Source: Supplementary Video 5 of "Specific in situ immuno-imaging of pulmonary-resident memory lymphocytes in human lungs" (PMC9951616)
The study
The authors develop a fibre-based endomicroscopy method, combining fluorescence intensity and fluorescence lifetime imaging, aimed at detecting antibody-labelled resident memory T and B cells in donated human lungs ventilated outside the body.

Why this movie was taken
It is the baseline recording, made before pre-labelled cells (FITC-CD69 with PE-Dazzle-CD103 or -CD20) are instilled. The imaging fibre (Panoptes) is passed through a bronchoscope and navigated to the alveolar space; no label has been added according to the caption. Four panels show the same field, left to right: green intensity, green lifetime, red intensity, red lifetime. Green is 498-565 nm (FITC window, where lung collagen and elastin can also autofluoresce); red is 620-764 nm (PE-Dazzle window). Intensity bars run 20-120, lifetime bars 0-5 (unit not printed). Scale bar 100 µm. The system records about 3 frames per second; the printed counter runs from frame 15 to 34. The file name in the frames reads "BRMdelivery2", which does not itself say baseline, so the match rests on the caption and file number.

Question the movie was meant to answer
What signal, if any, does the lung give in each channel before labelled cells are added, and where is the fibre?

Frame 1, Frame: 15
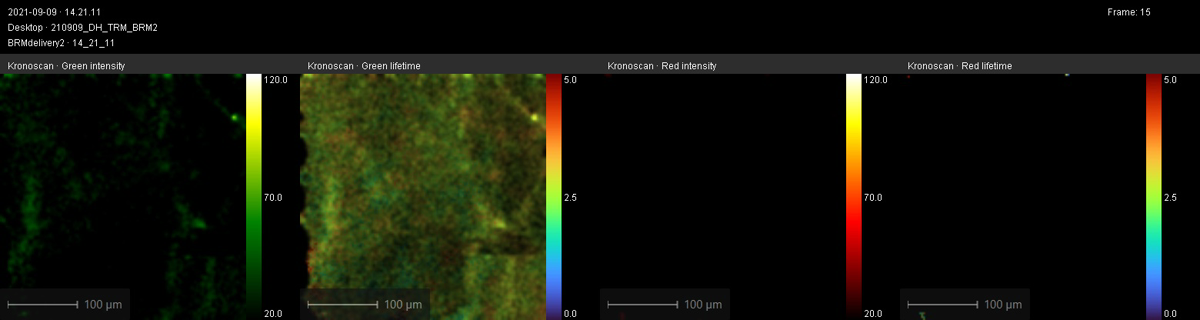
The distal lung is a foam of alveoli, air spaces about 200 µm across whose thin walls carry capillaries and a scaffold of elastin and collagen that stretches and recoils with each ventilated breath. Resident memory T cells (marked by CD69 and CD103) and B cells (CD20) can lodge in this tissue, and alveolar macrophages patrol the air-facing surface. The study wants to recognise antibody-labelled lymphocytes here, so it must first know how the unlabelled lung glows.

At this moment the tissue gives only weak, patchy emission in the FITC window, most of it near the bottom of the intensity range. Matrix autofluorescence probably accounts for it, since elastin and collagen make human lung glow most strongly in this window under blue light (PMC6363193). One thin, straight strand looks like an elastin fibre, but no clear alveolar wall network is visible, so the fibre tip may be poorly apposed to tissue or facing air space; a sharp straight break across part of the view suggests the lung also moved during the scan. Lifetimes are mixed, mostly from the middle of the scale upward, and noisy where photons are few. The compact bright spot roughly 10 µm across, where the strand ends, is not a cell: other recordings from the same day show it at the same place in the field, so it belongs to the imaging fibre. The PE-Dazzle window is essentially empty, so nothing here resembles a dual-labelled cell.

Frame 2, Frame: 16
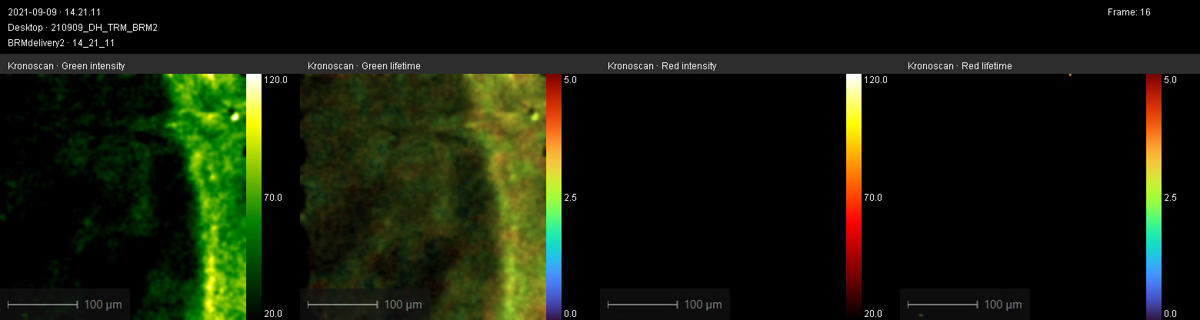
Elastin- and collagen-rich tissue has probably come up against the fibre tip: within about a third of a second a strongly autofluorescent band enters one side of the view, with a smooth edge, a strand running along it and a branch reaching toward the dim region. Such a jump is far too fast for cells to move or make matrix, so a ventilated breath or a shift of the fibre probably pressed the two together. At nearly 100 µm across in view, the band is much wider than a typical alveolar septum, so it may be a wall seen face-on, folded septa or the wall of a small airway or vessel. The dim area beside it is probably air space or tissue out of contact. The band's lifetime is fairly even, somewhat above mid-scale, as one shared matrix source might give.

The compact spot stayed put while the tissue changed and brightened as the band arrived behind it, as a flawed fibre core that passes extra light would. The PE-Dazzle window remains essentially empty, even over this bright tissue.

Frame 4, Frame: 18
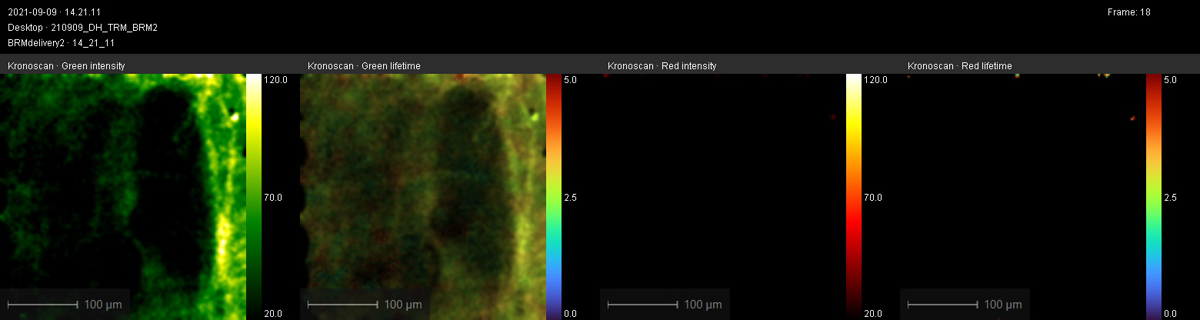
An air space the size of an alveolus is opening beside the autofluorescent band, probably as a breath inflates the tissue, or as the lung slides to show a different plane. In about two-thirds of a second the dark space widens from roughly 60 to 105 µm and its rounded end becomes clear, enclosed by a curved wall continuous with the band. The tissue also slides tens of micrometres past the tip, so sliding may account for part of the widening. The band now shows two bright strands running side by side, probably elastin bundles, suggesting an alveolar duct or a shared wall pulled taut.

The flawed fibre spot and the dark point beside it stay fixed while the tissue slides. Over this very bright band the spot also gives faint, long-lifetime signal in the PE-Dazzle window, in this frame and the one before. It stays with the fibre and not with the tissue, so it is not evidence of a labelled lymphocyte.

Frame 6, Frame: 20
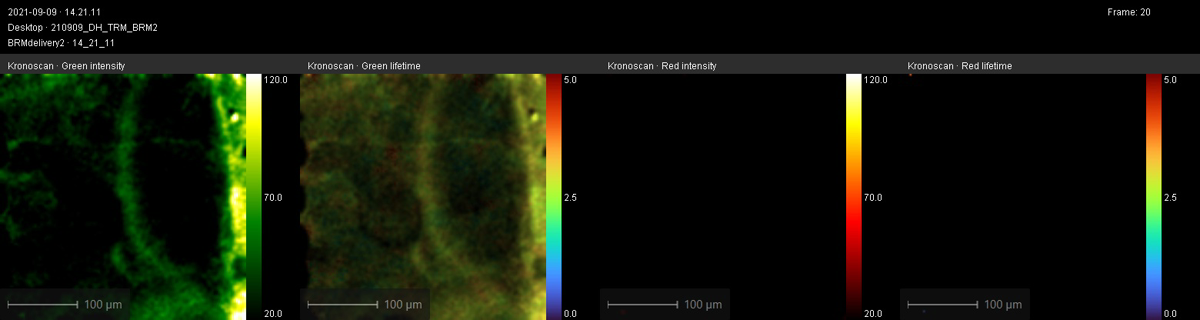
The air space is still opening, more slowly, and its full alveolar outline now emerges: within about two-thirds of a second its width grows from roughly 105 to 120-130 µm. The opposite wall, a dim blur before, sharpens into a continuous curve that meets the base of the band. That wall barely shifts sideways while the band moves away from it, so rigid sliding alone cannot explain the widening. Inflation would fit, although tilting of the tissue under the tip could also expose a wider section. The tissue is sliding lengthwise too, carrying the rounded end seen earlier out of view and bringing the opposite end in.

On the wall's far side, a dark-rimmed disc about 90 µm across lies against it without interrupting it, visible mainly in the lifetime signal. It could be a neighbouring alveolus in section, or a bubble or droplet trapped at the tip. A thin strand crosses the air space, continues past the wall and travels with the tissue, so it is probably elastin at another depth. Wall and band share similar lifetimes, consistent with common matrix.

The fibre's fixed spot stays bright in the FITC window but no longer registers in the PE-Dazzle window.

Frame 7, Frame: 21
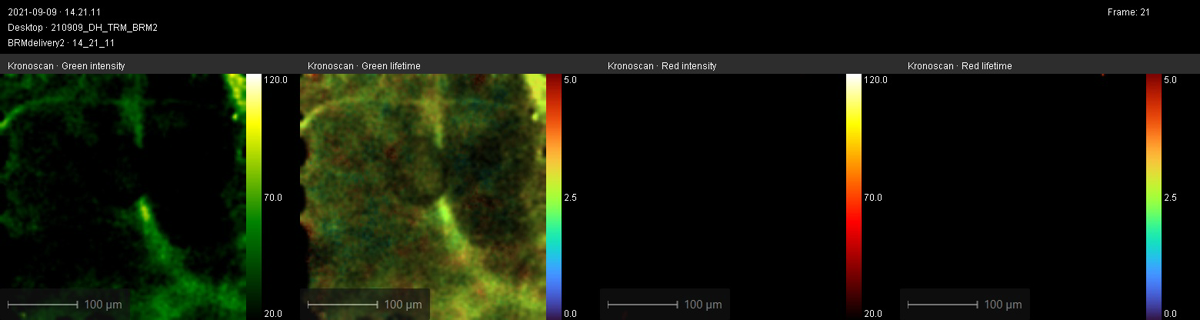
The lung has moved so that the fibre now samples a different section of the alveolar wall, and in one frame the nearly continuous wall gives way to two segments separated by about 75-80 µm. Septa do not tear and retract this cleanly in a third of a second. The dark-rimmed disc that lay beside the wall now sits exactly in the gap, its rim touching both cut ends, so it is probably hiding the wall or lifting it away from the fibre. A disc that comes to overlie a wall is better explained as a trapped air bubble or fluid droplet than as a neighbouring alveolus, though tissue at another depth remains possible. It has moved with the sliding tissue, by about 50 µm lengthwise, and slightly toward the wall. Most of the bright band has been carried out of view.

The crossing strand has also shifted about 50 µm lengthwise and bends at one end, so the tissue is probably deforming as well as sliding.

The fibre's fixed spot dims as the band leaves, since its brightness depends on the tissue behind it. The PE-Dazzle window remains essentially empty.

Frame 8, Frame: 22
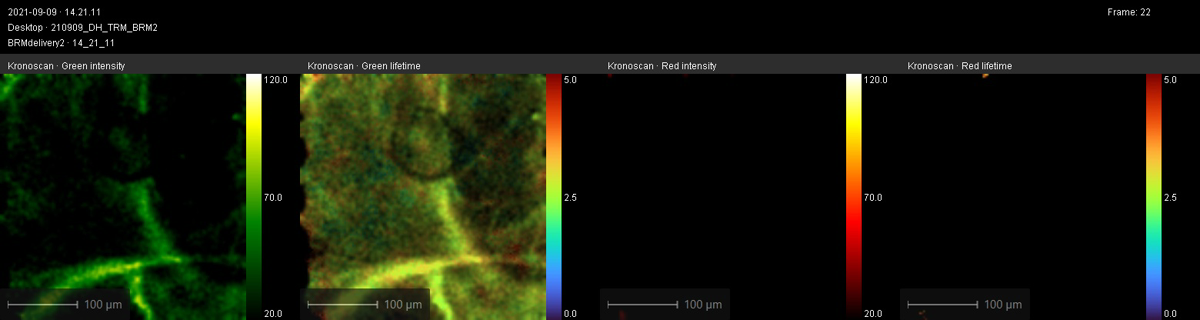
The fibre tip is now viewing a septal junction, where the walls of neighbouring alveoli meet and share their matrix. The tissue has slid lengthwise by roughly 25-50 µm, bringing in a bright, gently curved strand that crosses the base of the wall, with another wall leaving its far side. The strand's lifetime is slightly longer than that of the walls it joins, perhaps from a different elastin-collagen mix, although the difference is small.

The dark-rimmed disc, still about 90 µm across, is now at its clearest, and the wall ends abruptly at its smooth edge. It has again slid lengthwise with the tissue, by about 45 µm, so it is carried by the lung surface and not fixed to the fibre. An air bubble or fluid droplet trapped against the tissue still fits best, hiding the wall without replacing it. It is far too large for a lymphocyte or macrophage.

The PE-Dazzle window stays essentially empty, even over the bright junction.

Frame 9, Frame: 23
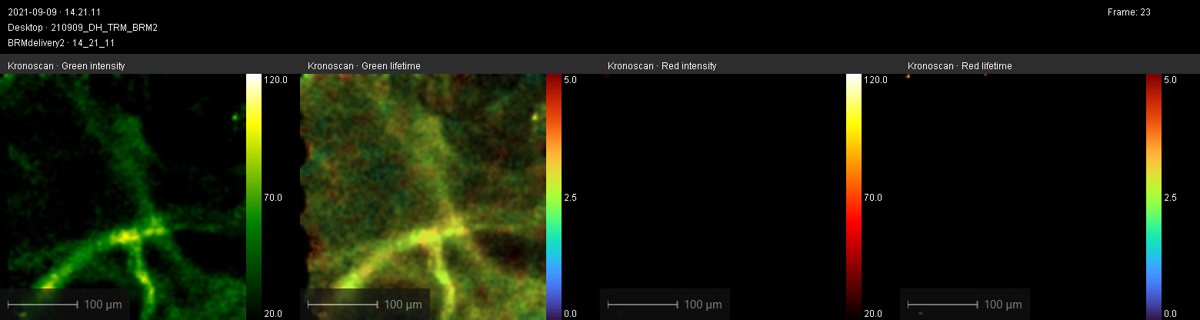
The septal junction is being carried along and bent as the lung shifts against the fibre. In about a third of a second it slides roughly 50 µm, while the far end of its curved strand moves less, so the strand arches more steeply. The attachments of the walls on its two sides also draw closer, from about 40 to 25 µm apart. Rigid sliding would not do this, so the tissue is probably also deforming or tilting, with ventilation or fibre pressure as possible causes.

The dark-rimmed disc has been carried almost out of view; a faint dark arc, probably its lower rim, remains at the field's edge where the bright part of the wall ends. About 50 µm more of that wall is now uncovered between the arc and the junction, so the disc has moved along the wall as well as with it. This fits a loose bubble or droplet, and no collapse is seen. The uncovered wall is broad and diffuse, probably lying obliquely to the tip.

The strand brightens in patches where walls meet, perhaps from overlapping matrix or closer contact. Its lifetime is hardly longer than the descending wall's here, which weakens the idea of a different matrix mix. The PE-Dazzle window stays essentially empty.

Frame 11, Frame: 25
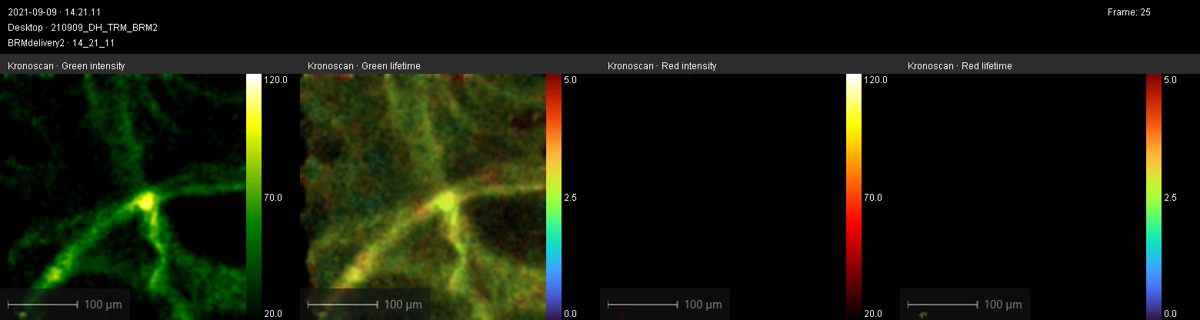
The septal junction is closing up into a tight node where the walls of several air spaces meet. Over about two-thirds of a second, the attachments on the two sides of the curved strand converge from about 25 µm apart until they overlap, the small gap beside the descending wall closes, and the bright patches merge into a knot about 25 µm across. The knot's lifetime is closer to the descending wall's than to the curved strand's, so overlapping matrix probably makes it; an autofluorescent macrophage remains possible. The arch sharpens into an angle while the descending strand kinks, as if partly slack, suggesting uneven strain from ventilation or fibre pressure.

The junction travels only about 40-50 µm in this time, slower than before, and the neighbouring air space is more clearly outlined. The fibre's fixed spot fades out because dark air space now lies behind it. The PE-Dazzle window stays essentially empty, even over the knot.

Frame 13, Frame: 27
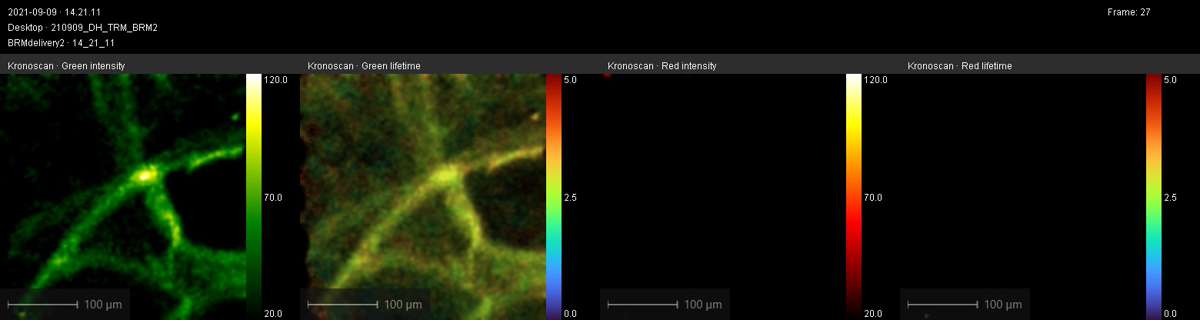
The septa around the junction straighten and the air spaces between them are opening, as if the walls were being drawn taut. The descending strand, kinked and probably slack before, straightens and the bright part above its meeting with the neighbouring wall lengthens from about 80 to 105 µm, mostly in the first third of a second. That wall now overlies it, so the two ends may not be exactly the same tissue points. The junction travels another 35-40 µm, but the strand bordering the large air space moves farther and the opposite wall much less, so that space widens from roughly 110 to 135 µm. This unequal movement supports local stretch, probably from inflation or fibre drag, although tilting could contribute.

The arch also opens toward a straighter line, reversing its earlier sharpening. The knot draws out a little along it, from nearly round to about 32 by 18 µm, with little change in lifetime, favouring overlapping matrix over a macrophage.

The fibre's fixed spot returns as tissue comes behind it again. The PE-Dazzle window shows only a faint patch at the field's edge, unmatched by tissue and probably background.

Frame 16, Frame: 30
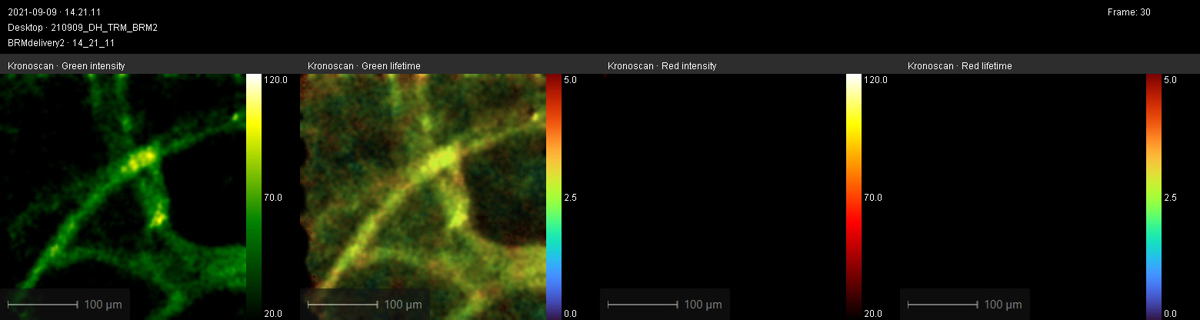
The large air space keeps opening, but the short septum beside it now shortens in view, so a uniform breath-driven stretch no longer fits. Over about a second, the strand bordering that space moves some 45 µm while the opposite wall barely shifts, widening the space from about 140 to 180 µm. Meanwhile the descending strand shortens from roughly 110 to 90 µm, mostly in the first third of a second, and its fluorescence gathers at its foot. It may be unloading and recoiling as the curved strand straightens, or tilting out of plane.

Its foot forks around a gap of roughly 25-35 µm, then one limb fades, joining the gap to the neighbouring air space. The limb probably left the viewing plane rather than broke.

The knot travels only about 20 µm, stretches along the strand and dims, as matrix pulled apart or shifting from the focal plane would; a macrophage is less likely. The strand's lifetime is barely distinguishable from the walls', weakening my suggestion of a different elastin-collagen mix. The PE-Dazzle window shows no tissue-matched signal.

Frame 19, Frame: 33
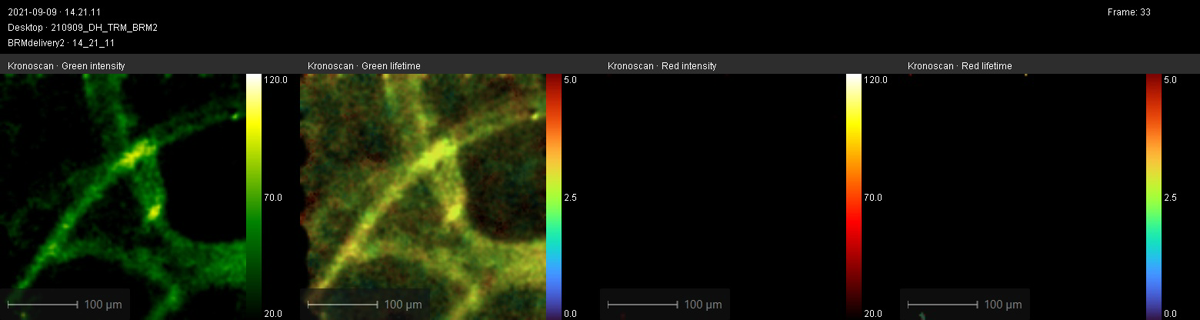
The lung tissue has nearly come to rest against the fibre, so the junction now holds its shape. Over about a second the knot, the descending septum and its bright foot drift together by about 10 µm, slowing from about 5 µm to less than 2 µm per frame, while the far wall moves about 3 µm and the neighbouring air space keeps almost the same width. This could be the pause near the end of a breath, or simply a settled fibre; the movie shows no ventilator timing.

With less motion, the descending septum looks like a broad, sheet-like wall, and a gap about 10-15 µm wide persists just beneath the knot. It is probably the angle between diverging strands or a capillary lumen, although a large pore of Kohn is possible.

The fibre's fixed spot again gives a trace of long-lifetime signal in the PE-Dazzle window for one frame. Because the spot belongs to the fibre, this is probably light leaking through a flawed core. The tissue itself gives none, and no dual-labelled cell is evident.

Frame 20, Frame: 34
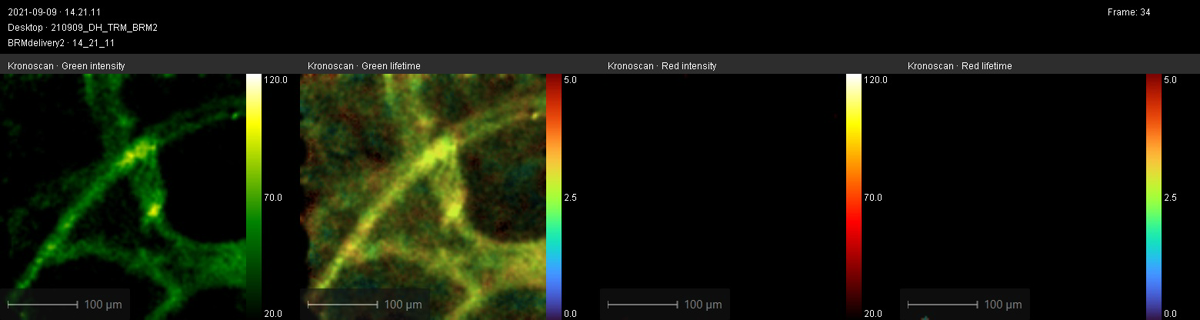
The lung tissue is now almost still against the fibre: the knot and the bright foot of the descending septum move only about 1 µm in a third of a second, and the large air space keeps its outline. In an unfixed lung this means the forces on this patch are briefly balanced, either at a pause in the breath or because the fibre has settled.

The small gap beneath the knot loses its rounded shape and blurs into faint streaks along the septum. That favours a cleft between diverging strands over a capillary lumen or pore of Kohn, though one noisy frame cannot settle it.

The fibre therefore ends in distal lung, probably among alveoli. The unlabelled tissue gives structured, mid-scale-lifetime signal in the FITC window, probably from elastin and collagen. In the PE-Dazzle window it gives none above the display's lower limit of 20; only a trace at the fibre's fixed spot shows. FITC-CD69 would thus have to be told from matrix, while PE-Dazzle markers bright enough to clear that limit would face little tissue background here.

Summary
The distal lung is a foam of air spaces whose septa share an elastin and collagen scaffold, so pulling one wall loads its neighbours. Over about 6 seconds the tissue moved past and deformed against the fibre, too fast for cell migration or matrix growth. At frame 15 it gave only weak, patchy signal in the FITC window, probably from poor contact. From frame 16 a bright matrix band arrived, and by frame 20 a neighbouring air space had widened from about 60 to 120-130 µm. At frames 21-22 a dark-rimmed disc overlay and interrupted a wall as the lung slid to a septal junction; by 23 the disc was almost out of view. Between frames 23 and 25 the junction tightened into a knot; by 27 its descending septum had straightened. By frame 30 that septum had shortened while the adjoining air space kept opening, so uniform inflation alone does not fit. By frames 33-34 the tissue was nearly still. Ventilation, fibre pressure and tilting cannot be separated here.

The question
The movie answers this partly. The lung gives structured signal in the FITC window, with mostly mid-scale or slightly longer lifetimes, probably elastin and collagen autofluorescence (frames 20, 23, 27, 34). The PE-Dazzle window shows no tissue signal above its lower display limit of 20, even over the brightest matrix (17, 18); weaker background would be hidden. Brief faint signals at a fixed spot (17, 18, 32, 34) come from the imaging fibre, since the spot recurs at the same place in Videos 9 and 12 from that day. Curved septa around air spaces place the fibre in distal lung, probably among alveoli, although an alveolar duct is possible. No dual-labelled cell is evident; Video 12, displayed with the same limits, shows compact bodies bright in both windows. The movie cannot prove that no label was present. Its date and "BRMdelivery2" name match Video 12, an after-antibody recording about three minutes later, whereas the pre-labelled-cell Videos 6 and 8 carry another date. "Delivery" alone proves little, because the Video 9 baseline also carries it.

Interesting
First, neighbouring septa deformed unequally: the descending septum straightened at frame 27, then shortened by frame 30 as the large air space widened. This could reflect local differences in septal load or stiffness. I am fairly sure of the unequal motion in view, but unsure of its cause. Synchronised airway pressure, a breath-hold and depth-resolved imaging would separate stretch from tilt and fibre pressure.

Second, a disc about 90 µm across lay beside a wall at frame 20, overlay it at 21-22 and was nearly carried out of view by 23. It slid with the tissue and also along the wall, so a loose bubble or fluid droplet fits, perhaps related to airspace fluid. My confidence is moderate. Repeat sites, a fluorescent fluid tracer and lavage could test this.

Third, the junction knot formed as walls converged (frames 23-25), then lengthened along its strand and dimmed (frames 26-34). Overlapping elastin is likelier than an autofluorescent macrophage, with moderate confidence. Second-harmonic collagen imaging, with elastin and CD68 staining of the same site, would decide.

